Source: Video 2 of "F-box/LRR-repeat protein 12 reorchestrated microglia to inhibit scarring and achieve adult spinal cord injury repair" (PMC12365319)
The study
The authors study spinal cord injury in adult mice and the role of FBXL12, a substrate-recognition part of an E3 ubiquitin ligase, in microglia, the resident immune cells of the central nervous system. They work in injured mice and in cultured microglia in which the amount of FBXL12 has been changed.

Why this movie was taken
It is one of four live-cell movies of cultured microglia, made to compare wild-type cells, cells overexpressing normal FBXL12, cells overexpressing a T128A point mutant, and cells lacking FBXL12. This one shows the cells overexpressing normal FBXL12. The cells appear to be the mouse microglial line SIM-A9, from the text; the caption says only microglia. It is a single greyscale panel that looks like transmitted light, with no fluorescent marker visible; the imaging method is not stated. The printed clock runs from 0 to 30 min over 72 frames, about 25 s apart if evenly spaced. The length of the black scale bar is not given.

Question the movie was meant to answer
How much, if at all, do microglia overexpressing FBXL12 move over half an hour, for comparison with the other three cell types?

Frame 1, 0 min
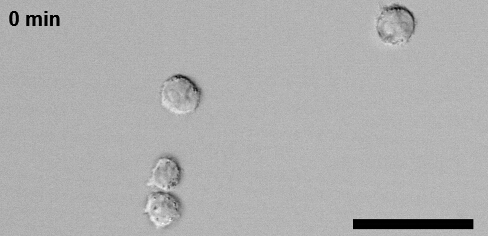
These are four isolated cultured microglia, immune cells that in the injured spinal cord travel to damage and clear debris. In migrating cells generally, actin polymerisation pushes the front membrane outward, adhesions grip the substrate, and myosin contraction brings the rear along. FBXL12 is the substrate-recognition part of an SCF-type ubiquitin ligase, choosing which proteins are tagged with ubiquitin, often for degradation. Raising its level could therefore shift the turnover or activity of proteins controlling this machinery. The T128A comparison asks whether threonine 128, possibly a phosphorylation site, matters to FBXL12's effect.

At the start, the cells are compact and weakly polarised: the two upper cells are nearly circular, with only slight roughness or a tiny projection at the margin and no broad lamellipodium. The lower two sit almost in contact; the smaller one extends a short pointed process from one side, and its neighbour has a slightly ragged edge, so some local membrane activity or attachment is likely. Their dark granules are probably vesicles or lysosomes. The one-sided shading comes from the optics, so it does not mark a cell front. Rounding could reflect loose adhesion, recent plating or low protrusive activity, and one frame cannot tell whether these cells will move.

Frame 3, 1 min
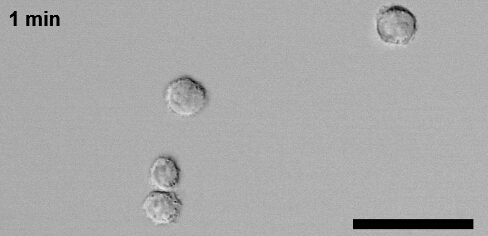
The microglia are already remodelling their edges, and one is shifting position without first building a broad front. The smaller cell of the lower pair withdraws its pointed process: it becomes shorter and blunter, then is gone within about a minute, leaving an oval body. Loss of local adhesion and actin disassembly, perhaps with myosin pulling, would explain such a fast retraction. Its neighbour stays close by, while its ragged margin changes from place to place, which fits small protrusions forming and withdrawing without one side winning.

The cell above the pair moves by roughly a seventh of its diameter, away from its starting side, while remaining round. Because the others do not shift with it, stage drift is unlikely. It could be weakly adherent, amoeboid-like movement, or passive rolling of a loosely held cell; one short step cannot separate these. The most distant cell barely moves. Whether FBXL12 contributes needs the comparison cells.

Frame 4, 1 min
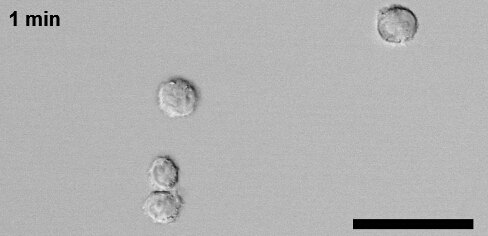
The microglial cell above the pair makes another quick shift while staying round, moving about a fifth of its diameter away from the distant cell in under a minute. The pair stays in place and the distant cell barely moves, so stage drift cannot explain the shift. The moving cell shows no broad lamellipodium. Its margin becomes slightly rougher on the side facing the pair and its surface and internal texture rearranges, which could be small actin-driven ruffles under a contractile cortex. A loosely attached cell turning or being nudged by the medium would also change its texture this way, so the step does not prove active crawling.

The smaller paired cell remains oval, with no sign of its lost process regrowing, so the retraction has held so far. Its neighbour keeps a ragged margin without advancing, suggesting that its local edge activity is not being turned into movement. Displacement is therefore concentrated in one of the four FBXL12-overexpressing cells.

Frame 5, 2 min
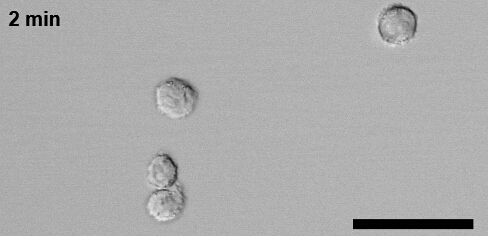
The larger cell of the lower pair now concentrates its edge activity on one side. The small projection it had beside its neighbour becomes a thin, curved membrane fold that reaches up to the smaller cell's flank, while the ragged points on its opposite margin draw in. Its body shifts only slightly toward the fold. Local actin assembly pushing out a ruffle, with retraction across from it, would explain this brief asymmetry. The fold may be touching the neighbour, but overlap in this view cannot prove adhesion, and nothing shows engulfment.

The smaller cell stays oval, moves very little and does not regrow its process. The cell above the pair has nearly stopped: it moves by about a twentieth of its diameter and does not widen, so there is no sign that it has begun to spread on the substrate. Its earlier steps were therefore not the start of steady migration. The distant cell stays round and in place, so these microglia are active at their edges but gain little distance.

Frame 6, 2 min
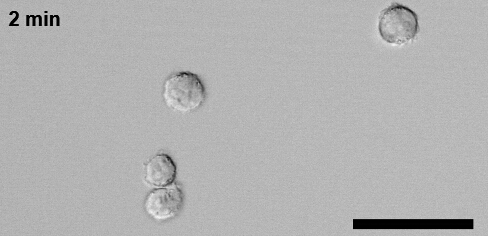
The microglial cell above the pair starts moving again, but in a new direction: it shifts about a quarter of its diameter away from the pair and somewhat toward the distant cell, reversing part of its earlier path. The near-stop in my last note was therefore a pause. Its slightly angular outline becomes rounder as it moves, with small irregularities along the leading margin but no broad lamellipodium. Weak adhesion with a contractile cortex could allow such quick changes of direction, though passive rolling or medium flow remains possible.

The paired cells shift together only slightly, roughly opposite to the moving cell's sideways step, so they may be loosely coupled. The larger cell's fold persists at its neighbour's flank. The smaller cell rounds up and puts out tiny projections on its free side, probably actin-based, showing that its edge has not gone quiet after losing its process. The distant cell stays almost in place with fine roughness at its margin.

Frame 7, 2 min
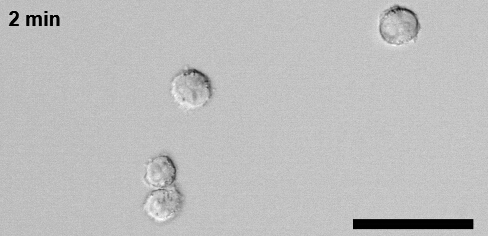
The microglial cell above the pair takes a second step in roughly the same direction, shifting about a fifth of its diameter, mostly sideways toward the distant cell's side. Two successive steps give it brief directional persistence, although its earlier reversals argue against calling this sustained migration. It stays round with no lamellipodium, but tiny projections appear along its margin, including on its leading side, probably from local actin assembly or small blebs.

A dark granule and a larger internal body seem to travel with the cell, lagging slightly behind its outline. That makes a large roll less likely during this step, but gliding or being carried by the medium would look similar.

The paired cells barely move and stay together. The smaller one reshapes the fine projections on its free side, while the larger one keeps its fold. The distant cell's margin smooths without real travel, so edge activity and displacement remain largely uncoupled in these cells.

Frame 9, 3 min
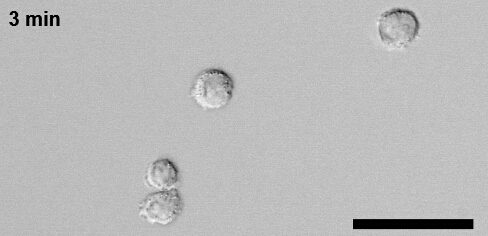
The microglial cell above the pair now moves persistently and faster. It goes a little over half its diameter toward the distant cell's side, with the second step nearly twice the first, extending its previous heading. As it travels, fine spikes gather into a pointed tuft at its rear, while the front stays smooth and rounded without a lamellipodium. That front-rear difference would fit amoeboid migration, with myosin contraction probably concentrated behind. The pace argues for caution: the fastest primary microglia tracked in narrow channels reached 0.66 µm/min [PMC3853476], far below two-thirds of a diameter a minute for a cell of ordinary size. The tuft could instead be retraction fibres dragged behind a weakly held cell as rear adhesions let go. Its granule pattern rearranges too much to follow, so partial rolling is still possible, and my earlier argument against it is weaker here.

The larger paired cell pushes a jagged protrusion outward on the side away from its fold, becoming broader and angular, probably through new actin assembly; its body does not follow. The smaller cell remains rounded beside it. The other three share a slight shift, perhaps drift, but it is far smaller than the moving cell's run and in a different direction.

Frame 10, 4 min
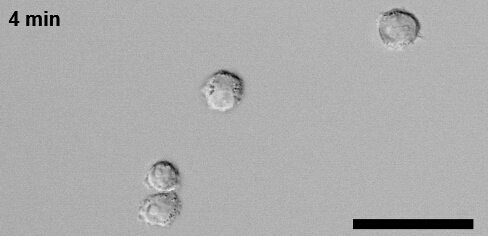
The microglial cell above the pair keeps its heading but slows, covering about a quarter of its diameter toward the distant cell's side. Its pointed rear tuft shortens into a blunt corner, as expected if trailing membrane is being released or pulled in, and the front again advances without a lamellipodium. Inside, a large rounded body, possibly the nucleus or a vacuole, becomes distinct, with dark granules, probably vesicles or lysosomes, clustered on both flanks. This could be organelle rearrangement in a polarised cell, but a change in focus or partial turning could also expose them. The rear corner keeps its orientation, which argues mildly against free rolling.

The larger paired cell pulls in much of its jagged protrusion and becomes smoother, so that extension did not become a stable front. The pair shifts slightly together and remains closely apposed. The distant cell extends fine filopodium-like spikes from one side while staying in place, so its edge is active without producing travel.

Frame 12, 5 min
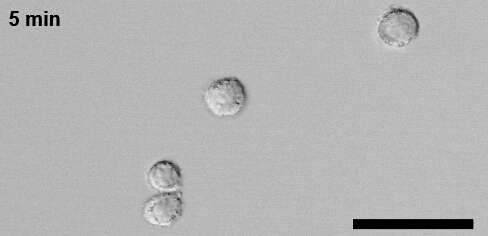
The microglial cell above the pair loses its heading. It first continues a short way toward the distant cell's side, bulging there as its trailing corner disappears, then rounds up and turns toward the pair, for a net shift of only about a sixth of its diameter. Losing front-rear asymmetry as travel slows and turns would fit an amoeboid polarity that needs continual renewal, though release of a trailing attachment would look the same. Its flanking granule clusters spread into a looser rim. The large internal body stays visible, now lies toward the side away from the distant cell, and shows a compact inner spot resembling a nucleolus, so it is more likely the nucleus than a vacuole. Its new position suggests that the cell has turned somewhat or rearranged internally.

The paired cells shift slightly together away from their free, spiky sides, while the distant cell holds position, so drift is unlikely. Both withdraw projections on those sides, and the larger keeps a small pointed fold beside its neighbour. Retraction opposite the shift suggests that contraction moves them a little, probably with weak coupling. The distant cell's spikes also vanish, and small new projections form elsewhere on its margin, so none of these extensions has become a stable front.

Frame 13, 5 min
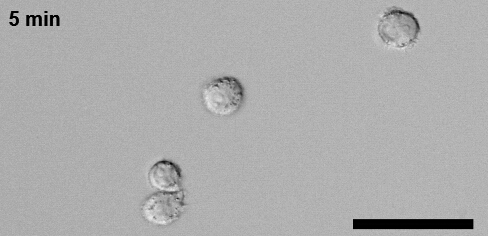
The larger paired cell rebuilds its fold into a thin, angular membrane flap beside its neighbour, with a short spike on its outer edge. Local actin assembly probably drives this, and its return to roughly the same place suggests that this part of the cortex stays prone to protrude. Its opposite margin also moves out slightly, so the cell broadens rather than travels. The smaller cell draws in the thin membrane rim on its free side and tapers toward the flap. That could reflect pulling at a shared contact, but overlap would look similar.

The microglial cell above the pair has nearly stopped. It rounds further and slips back by less than a tenth of its diameter, away from the distant cell, so its polarity has not been re-established. Its dark granules gather more on the side facing the distant cell, by internal transport or slight turning. The distant cell stays essentially in place while fine, probably filopodial, spikes appear along its lower margin.

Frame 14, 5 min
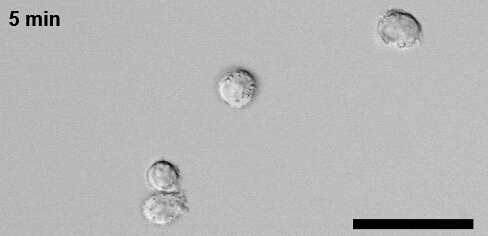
The microglial cell above the pair restarts its travel, moving about two-fifths of its diameter toward the distant cell and resuming roughly the heading it had lost. The stall was therefore another pause. This time it moves without a rear tuft or lamellipodium, staying round and slightly more compact, so a visible tail is not needed for a fast step. Its dark granules separate into two groups flanking a rounded internal body, resembling their arrangement during the earlier run. That could reflect renewed internal polarity, but partial rolling or a focus change would look similar, and passive carriage remains possible.

The larger paired cell spreads its angular flap into a broader, ragged protrusion on its outer side, probably by actin assembly, while its opposite edge holds. The smaller cell rounds up and loses its taper toward that flap, so any pull there has probably eased. The distant cell becomes oval and extends fine spikes from one end, with little net travel.

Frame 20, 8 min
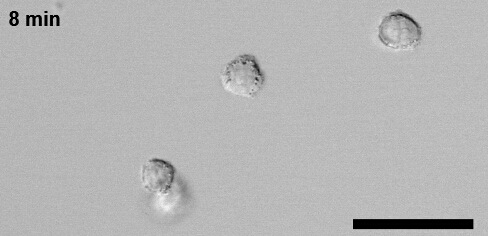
The larger paired microglial cell loses its hold on the substrate and probably swings upward while still held beside its neighbour. It first withdraws the ragged protrusion on its outer side, then tilts. From about 7 min its sharp outline fades step by step, over a little under a minute, into a bright blur partly overlapping the smaller cell. The other three cells stay sharp, so this cell has left the focal plane, and the gradual loss fits peeling off rather than a sudden break. Retraction followed by adhesion failure would explain the order, and lysis is unlikely to be the cause because a compact body remains. Its staying beside the smaller cell strengthens the case for a physical link. That neighbour becomes more angular and shifts about a sixth of its diameter away, perhaps under pull.

The cell above the pair dips briefly, then travels about two-fifths of its diameter, mainly away from the pair, before slowing. A small trailing point forms and its granules spread around the rim, suggesting renewed polarity, although partial turning remains possible. The distant cell makes only short-lived spikes and stays in place. Such weak attachment keeps passive movement plausible.

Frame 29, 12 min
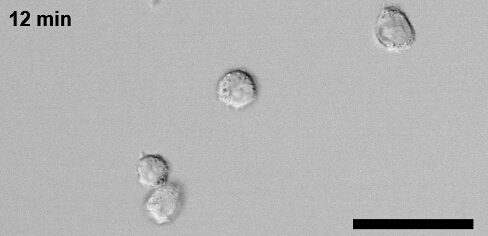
The larger paired microglial cell survives its lift-off and partly settles again: by 9 min its outline and granules return to focus beside its neighbour, so lysis is ruled out. Its hold stays weak, because from about 10 to 11 min it blurs a second time and draws out a pointed lower tip. Over the same minute both paired cells shift the same way, the larger by about a third of its diameter, while the other two hold still. This is the best evidence so far for a physical link. Dark granules, probably vesicles, gather in the smaller cell on its contact side.

The cell above the pair reverses toward it in two short steps, early and late, separated by a small retreat of about an eighth of its diameter, for a net third. A smooth, granule-poor rounded region shows on its pair-facing side, probably the nucleus again, then becomes less distinct as granules collect on one flank. Partial turning would look similar.

The distant cell raises and withdraws a spike, then tapers at that end. It gains little distance, but this is its clearest polarisation yet.

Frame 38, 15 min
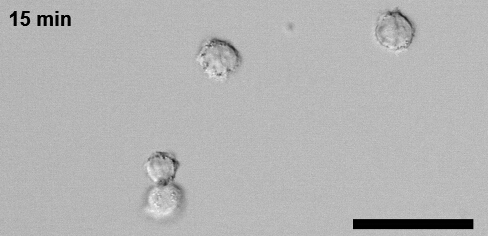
The microglial cell above the pair makes its longest run so far. It first steps away from the pair by a third of its diameter and slips back, then from about 13 min runs nearly a full diameter in roughly two minutes, away from the pair and the distant cell. Its granules mostly stay on one flank, arguing against free rolling. A floating particle drifts the other way, so simple carriage by the medium becomes less likely, though flow at the substrate may differ. By the end its pair-facing rear is ragged and lobed, probably from contractile folding or membrane released from adhesions.

The larger paired cell sharpens and puts out short spikes, then blurs again, so its resettling did not last. Meanwhile the two cells shift sideways in opposite directions and realign about their contact, as linked cells would, with dark material, perhaps granules or overlapping membrane, at the junction. In the same last minute both also move by about a quarter of a diameter toward the running cell, which is itself moving away from them. A push shared by three cells, perhaps local flow, therefore competes with amoeboid movement as the cause of the run. The distant cell loses its taper and rounds up in place, so its polarisation brought no travel.

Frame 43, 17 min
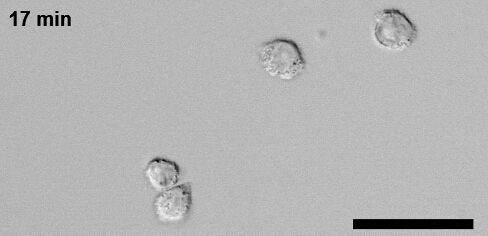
The microglial cell above the pair reverses toward the distant cell and makes its fastest run yet, about 1.6 diameters, two-thirds of it in the last two steps. Its lobed pair-facing margin is drawn in first, and a rounded body with inner structure, probably the nucleus, becomes clear before the run speeds up. The granules keep their layout along the trailing and pair-facing rim even during the fastest step, arguing against rolling but not sliding.

The floating particle now drifts the same way, over about half the distance, and rises and falls much as the cell does, although it does not speed up when the cell does. Flow may therefore contribute without simply carrying the cell.

The larger paired cell returns to focus, shifts about a quarter diameter the same way and regrows a pointed flap near its neighbour, probably by actin assembly. A clean boundary reappears at the junction, so overlap of the two cells made part of the dark material. A dark spot remains inside the smaller cell on its contact side, so granules gathered there probably made the rest. The distant cell stays put, presumably better anchored.

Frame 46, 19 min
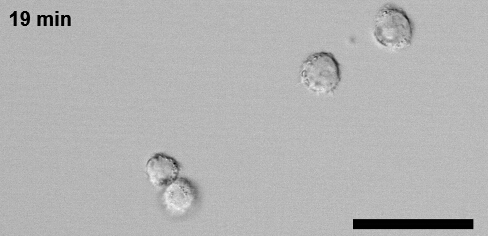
The microglial cell above the pair keeps travelling toward the distant cell's side, covering about one more diameter with slow, fast and then intermediate steps. The floating particle drifts the same way over about three-quarters of that distance, but it is fastest at first, when the cell is slowest. Their shared heading keeps flow in play, while the mismatched timing suggests the cell is not simply carried; weak adhesion under both flow and contraction would fit. Vesicle-like granules collect along its trailing rim and fine projections edge its pair-facing margin, still without a lamellipodium. Earlier granules near the opposite margin are lost, so my argument against rolling is weaker here.

The larger paired cell first keeps its flap, then withdraws it, rounds up, moves about a quarter diameter toward its neighbour and blurs. Retraction again precedes partial lift-off, as near 7 min, supporting loss of adhesion. The smaller cell shifts slightly ahead of it, still in contact. The distant cell elongates slightly but stays put.

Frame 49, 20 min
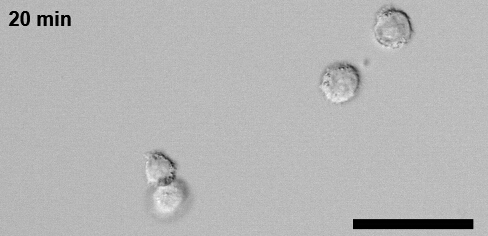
The microglial cell above the pair slows almost to a stop, then speeds up and turns. It covers over half its diameter, most of it in the last step, moving toward the distant cell's side while curving a little back in the pair's direction, though it stays far from them. Its outline briefly becomes angular, then rounds and softens during the fastest step, so it may be lifting slightly as adhesion loosens. Granules still line its trailing flank, arguing against free rolling. The floating particle turns the same way first and drifts slightly farther, strengthening the case for flow helping to move a weakly held cell.

The larger paired cell blurs further and swings about a third of its diameter the opposite way sideways, still beside its neighbour, so uniform flow cannot explain both movements. A tether at the contact probably guides this swing, and dark overlap returns there. The smaller cell narrows and extends a pointed process from its free side, through actin-driven protrusion or stretching against its own anchor. The distant cell stays put.

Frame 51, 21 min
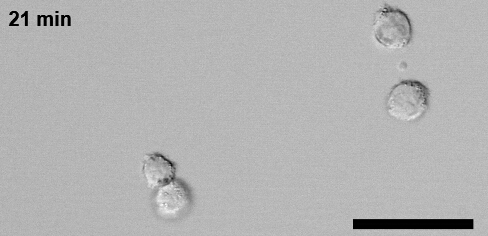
The microglial cell above the pair makes its fastest run yet, about 1.8 diameters in two nearly equal steps, carrying it past the distant cell without visible contact. That is about two body lengths a minute. T cells crawling in lymph nodes average just over 10 µm/min [PMC4865483], and the fastest primary microglia tracked in narrow channels reached only 0.66 µm/min [PMC3853476]. With no lamellipodium or tail, active crawling alone is unlikely. The floating particle heads much the same way but only half as far, perhaps because it lies in slower fluid, while a large, weakly held cell catches more shear.

During the second step, granules disappear from the cell's trailing flank and crowd the rim nearest the distant cell and on the leading side. This rearrangement suggests turning or partial rolling, so my previous argument against rolling no longer holds.

The larger paired cell regains some focus and barely shifts, while its neighbour pulls in its pointed process and rounds up; the dark overlap between them shrinks, as if strain were easing. The distant cell gathers small projections at its far end but stays put.

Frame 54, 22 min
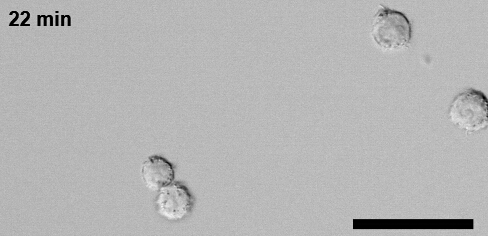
The microglial cell that passed the distant cell slows, then accelerates away to the edge of the field. It covers about 1.6 diameters, one of them in the last step alone, its fastest single step yet and more than active crawling should give. The floating particle shares the sideways heading but travels well under half as far, and it veers the opposite way vertically while losing focus, so it is a poor gauge of flow at the cell's height. Dark granules stay along the leading rim, which argues against a full roll, although optical shading darkens that side too. A thin strand appears at its lower margin in the last step, perhaps a retraction fibre. Sliding of a barely attached cell remains likeliest.

The larger paired cell settles again: its outline and scattered granules sharpen while it barely moves, so its adhesion is reversible. Its neighbour rounds up, and the dark junctional overlap fades further. The distant cell sharpens a spike at its far end without travelling.

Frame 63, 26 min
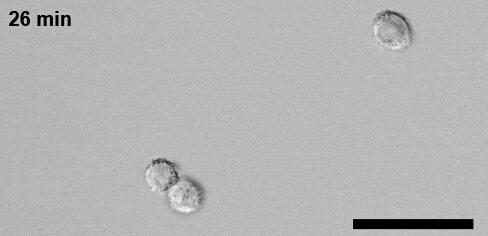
The fast microglial cell leaves the field, covering almost another diameter in a single step, so its later path and any re-adhesion cannot be followed. Speed this sustained still suits sliding of a barely attached cell better than crawling.

The larger paired cell swings around its neighbour, first shifting slightly back and forth, then moving mostly between 24 and 25 min. It ends about a third of a diameter away while the smaller cell moves far less, and their joining line turns by roughly 20 degrees. Contact persists throughout, so the smaller cell is probably the anchor and the junction a flexible tether. A fine membrane projection shows beside the junction during the turn, then becomes indistinct. The floating particle drifts in the direction of this swing, so flow could contribute. By 26 min the larger cell's margin softens, suggesting its resettling is again incomplete, while small dark points roughen the smaller cell's free margin.

The distant cell withdraws its spike, briefly roughens its opposite side, then smooths into an oval without travelling.

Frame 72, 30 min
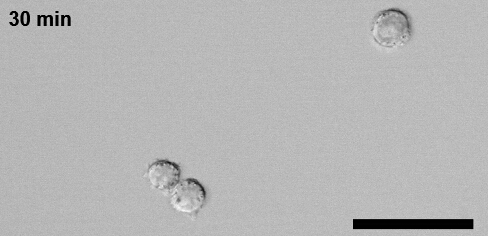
The paired microglia settle into a quiet phase: both stay in contact and shift by less than a tenth of a diameter, so the swing of the larger cell has stopped. Its soft margin sharpens by 29 min, which fits another return toward the substrate. The granules scattered across its face give way to a clearer centre, with one dark body, probably a large vesicle or lysosome cluster, left near its lower margin. Transport, turning or refocusing could each explain this.

Their edges remain active. A thin membrane fold appears beside the junction by about 28 min and persists, while the smaller cell raises short spikes on its free side and the larger cell ends with a small pointed tip, probably actin-based. None pulls its cell forward. The distant cell changes from oval to round without travelling.

Over half an hour, three of these FBXL12-overexpressing cells gain little distance, and the fourth's long, fast run was probably largely passive. Whether FBXL12 causes the weak polarity or attachment needs the comparison cells.

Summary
These microglia keep reshaping their edges, probably by local actin assembly and retraction, but without a lasting lamellipodium or firm attachment this rarely becomes travel. From 0 to 5 min all four raise and withdraw spikes, folds or small protrusions. The cell above the pair makes short, reversing steps and briefly forms a rear tuft at 3 min, which could mark transient amoeboid polarity or membrane dragged behind a weakly held cell. Near 7 min the larger paired cell withdraws its protrusion and lifts out of focus over a little under a minute, then settles by 9 min. It partly lifts again around 11, 15 and 19 to 20 min, so its adhesion is weak but reversible. It swings back and forth around its neighbour until about 25 min, as if tethered. From about 15 min the cell above the pair speeds up, reaching about two diameters a minute by 21 min, and leaves the field by 23 min. Such speed without a tail or broad front suggests passive sliding. The distant cell and the smaller paired cell stay nearly in place to 30 min.

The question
The movie answers this partly. Comparing 0 with 30 min, the distant cell and the smaller paired cell each end within about a fifth of a diameter of their start. The larger paired cell ends under one diameter away, mainly through swinging. The fourth cell is displaced about 1.5 diameters by 5 min and 3.5 by 19 min, then leaves, so its total is only a minimum. Active migration therefore looks low in three cells and uncertain in the fourth, whose path probably includes passive movement.

In the companion movies, none of the wild-type, T128A or FBXL12-lacking cells makes such a run in the same half hour; the single, unclustered cells shift by at most about 0.6 diameters. Several cells in each of those movies extend thin sheets or broad tapered edges onto the substrate, while the cells here stay round with spikes and small folds. So the clearest difference is poor spreading with FBXL12 overexpression, reduced in the T128A cells, rather than slower net travel. With four to six cells and one field per condition and no scale value, this does not prove an FBXL12 effect: plating time or flow in this dish could also explain it.

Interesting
1. The paired cells stay in contact for the whole movie while their joining line swings back and forth, ending turned by roughly 50 degrees (0, 15, 19 and 30 min). Both are smaller than the other two cells, so they could be recent sisters joined by a midbody; adhesion between unrelated cells is equally possible. Confidence is high for the persistent contact, low for sisterhood. Recording earlier, or staining midbody proteins and tubulin, would test it.

2. Protrusion withdrawal precedes lift-off in the larger paired cell near 7 and 19 min, suggesting that edge adhesions help hold it down. The link is not strict: a withdrawal at 4 min brings no lift, and near 11 min the cell draws out a pointed tip while lifted. Confidence is low to moderate, from one cell. Interference reflection or paxillin imaging, with and without a stronger adhesive coating, would test this.

3. The fast cell moves without a lamellipodium, at times alongside a floating particle, though their step sizes match poorly. It far outpaces primary microglia in narrow channels, which reached 0.66 µm/min [PMC3853476]. It could be sliding in flow, with some cortical contraction. Confidence in a passive part is moderate to high. Tracer beads, a sealed flow-free chamber, and actin or myosin inhibition would separate these, ideally in all four genotypes.

